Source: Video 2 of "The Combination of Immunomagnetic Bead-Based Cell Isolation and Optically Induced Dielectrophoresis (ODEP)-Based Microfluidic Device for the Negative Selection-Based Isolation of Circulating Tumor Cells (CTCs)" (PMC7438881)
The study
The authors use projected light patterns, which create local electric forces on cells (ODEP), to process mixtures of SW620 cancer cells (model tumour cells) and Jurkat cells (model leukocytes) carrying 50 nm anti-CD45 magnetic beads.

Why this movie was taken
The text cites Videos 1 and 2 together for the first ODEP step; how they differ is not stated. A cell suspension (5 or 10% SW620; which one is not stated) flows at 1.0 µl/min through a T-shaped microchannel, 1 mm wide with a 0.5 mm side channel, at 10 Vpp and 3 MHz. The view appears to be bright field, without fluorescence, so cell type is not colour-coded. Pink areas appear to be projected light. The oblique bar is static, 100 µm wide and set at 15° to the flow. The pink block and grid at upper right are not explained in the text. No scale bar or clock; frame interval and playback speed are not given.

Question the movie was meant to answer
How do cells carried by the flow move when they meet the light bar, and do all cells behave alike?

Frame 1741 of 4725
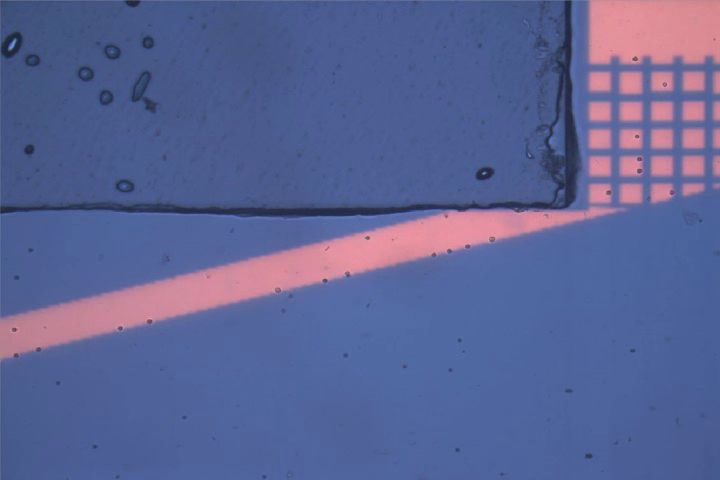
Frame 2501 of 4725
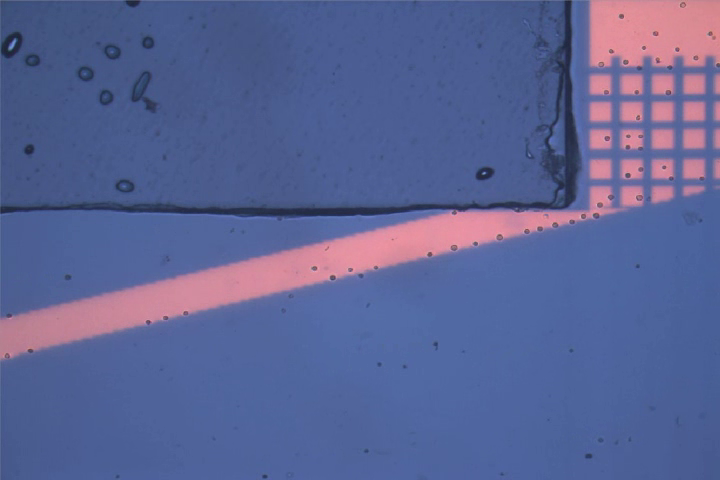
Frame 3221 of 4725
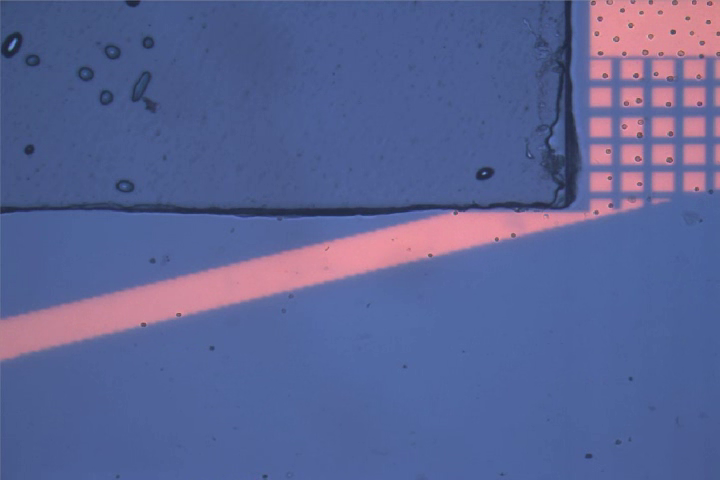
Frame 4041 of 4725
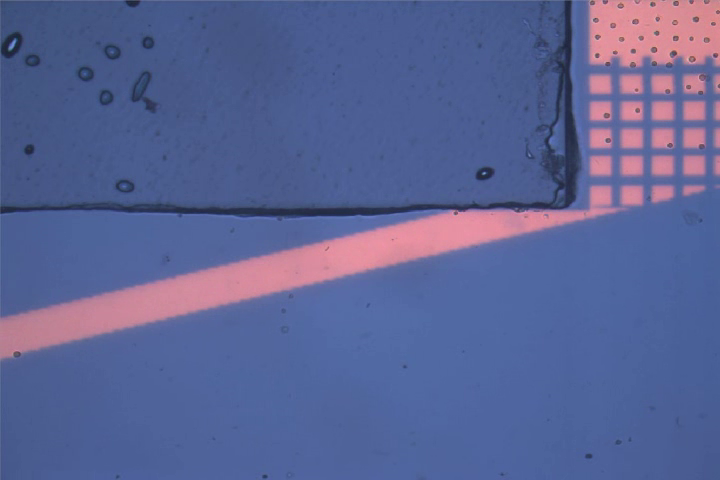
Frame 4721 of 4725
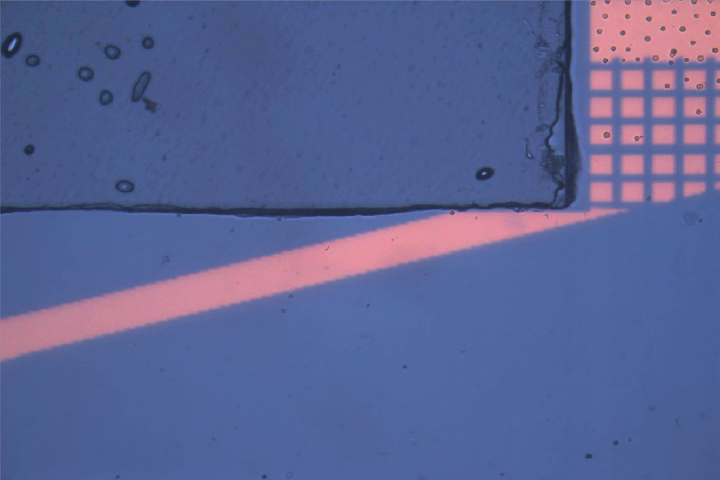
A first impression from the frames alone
Border shuttling is locked to the grid cycle and begins before the store is crowded. Seen: the kymograph shows saw-tooth tracks at the block border around frames 2165-2290 and 2700-2850, then a longer one over several cycles around 3500-4150. They repeat with each arriving row. The first precedes frame 2501, when the block held only about nine cells. Inference: this weakens the earlier explanation that shuttling comes mainly from crowded stored cells pushing back. Uniform light inside the block should give little gradient, so a border cell may simply be shared between two attractors, the block edge and the edge of each arriving square. A queue could then exist at any loading. In the long trace the track ends with a move toward the grid, as if a held cell was finally handed back.

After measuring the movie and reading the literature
Late arrivals fall back from filling light store
Cells at the edge of a lit storage area rock with each arriving row of a moving light grid even when the store is nearly empty, but arriving cells drop back onto the grid only later, when the store is well filled, and one movie cannot separate filling from elapsed time as the cause.

The projected grid moves up the side channel like a conveyor. Cells ride above each dark gap into a fixed lit block. The first reader proposed that border cells shuttle with each arriving row, that this precedes crowding, and that crowding is therefore not the main reason for the queue. I tracked the visible cells against the fitted grid.

What cannot be settled comes first. In this single run the store fills as time passes, and hand-back is predicted equally well by loading and by time. Crowding as the cause is therefore an inference. Video 1 is too coarse to repeat the test and Video 3 has no grid.

Seen: the rocking exists. When a gap reaches the block it vanishes, the edge reopens about one pitch lower, and border cells sag and are lifted again. Locking to the cycle is clear late (30 cells) and modest early (21 cells). Swing size is unrelated to neighbours in 129 cell-cycles; the near-empty example is a single cell. On this the reader is right. But the 2165-2290 trace is two cells crossing the line, one of which does swing, and the long trace is one cell that slid sideways and was never handed back.

Seen: dropping back across a gap is a different event. It occurred in none of 27 arriving cell-cycles with fewer than 16 visible stored cells and in 49 of 97 above that; on first arrival, 0/25 versus 19/47. All 14 cycles after frame 3150 had at least one, none of 12 before. Drops appeared beside the store first, then successively lower (frames 3129, 3249, 3329). So the early rocking does not show that a queue exists at any loading.

Untested: why. Stored cells keep about 42 µm apart without touching, which fits repulsion of like-polarised cells, known from simulation (PMC6190311). Against a simple crowding threshold, ten arrivals at 16 or more visible cells before frame 3150 were all accepted. Hand-back also rises with a downward drift of the whole store, and lower cells slow somewhat after frame 3900 (12 cells), so late back-flow may contribute. Between 3100 and 3900, however, lower cells rode normally while hand-backs already happened. Weaker-held bead-bound Jurkat cells, shown in Figures 3C and 4B, cannot be recognised here.

The source passages, Figures 2-5 and the supplement do not report any of this. About a quarter of the block lies outside the frame (inferred from Video 1). Overall: ordinary edge-following, plus a modest late backlog of practical interest to designers of light conveyors.

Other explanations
(a) First reader: a queue can exist at any loading. True of rocking; for hand-back 0/27 low-loading cell-cycles and 0/25 first arrivals. Those small counts still allow a low rate (by the rule of three up to about 12% per first arrival). About 8%.

(b) Late local back-flow or loss of grip with time. For: hand-back follows downward drift of the store (rho=0.65); cells low in the grid slow in the last period (0.82 of grid speed at y 120-150, n=7 cells; 0.93 at y 150-180, n=5; earlier 0.96-0.99). Against: lower cells ran normally at 3100-3900 (0.98, n=20 and 15) while hand-backs were already happening, and late windows at y of 120 or more slipped in only 1/105. Store drift could equally be the push itself. About 25%, more as a contributor after 3900.

(c) Weaker-held cells arriving late. Mean spot area 27.9 px handed back, 30.3 held; 20 cells involved, one failing 7 times. Figure 3C and 4B of the paper show bead-bound Jurkat cells are held less strongly, so this is plausible, but cell type is invisible here. About 15% as a contributor.

(d) Kymograph line crossed by different cells: true for 2165-2290, false for the other two traces.

(e) Tracking artefact: unlikely. Low-loading count stays 0/27 at thresholds 1.5, 4, 7 px and high-loading is 49, 49, 47 of 97; drops are visible by eye at frame 3729.

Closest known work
Nearest: PMC6190311 (opened, keyword passages): simulated similar DEP particles on a plane perpendicular to an AC field repel and end evenly spaced in a bounded region. Same: geometry and even spacing. Differs: no light pattern, conveyor or returned arrivals.

PMC4094478 (opened, passages): cell-cell dipole interactions shape cell distributions in a DEP device above a density threshold. Differs: chains at metal electrodes.

PMC11201910 (opened, passages): ODEP bead sorting hurt by aggregation at higher density. Differs: aggregation, not return.

PMC10745986 and PMC6266761, opened at passages: ODEP sorting and side-channel storage; no loading limit found.

Left as new: only the description of arrivals dropped back square by square and a backlog spreading along a moving light grid, in one movie.

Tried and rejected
Load versus time as predictor of hand-back: undecided. Late cycles: rate against load rho=0.66, against time 0.62; partial correlations 0.45 and 0.36, n=14.

Swing size against neighbours, neighbours above or below, total stored: none.

Hand-back against neighbours within 60 µm mid-cycle: inverse, opposite to a crowding account; probably biased because dropping cells have already left their neighbours. Local border cells: weak (rho=0.26, p=0.011). Cells sharing the comb: none (rho=0.04).

Late slips by number of cells ahead at y 62-90: 10/16, 53/74, 34/54 for 1, 2, 3 ahead, so no graded effect.

Ride height above the gap as a sign of back-flow: no consistent change.

Video 1 spectral test: failed its control. Early "slips" at y 62-90 (2 and 4 windows before 3100) can include admitted cells resting while gaps pass; the comb test gives 0 before 3100.

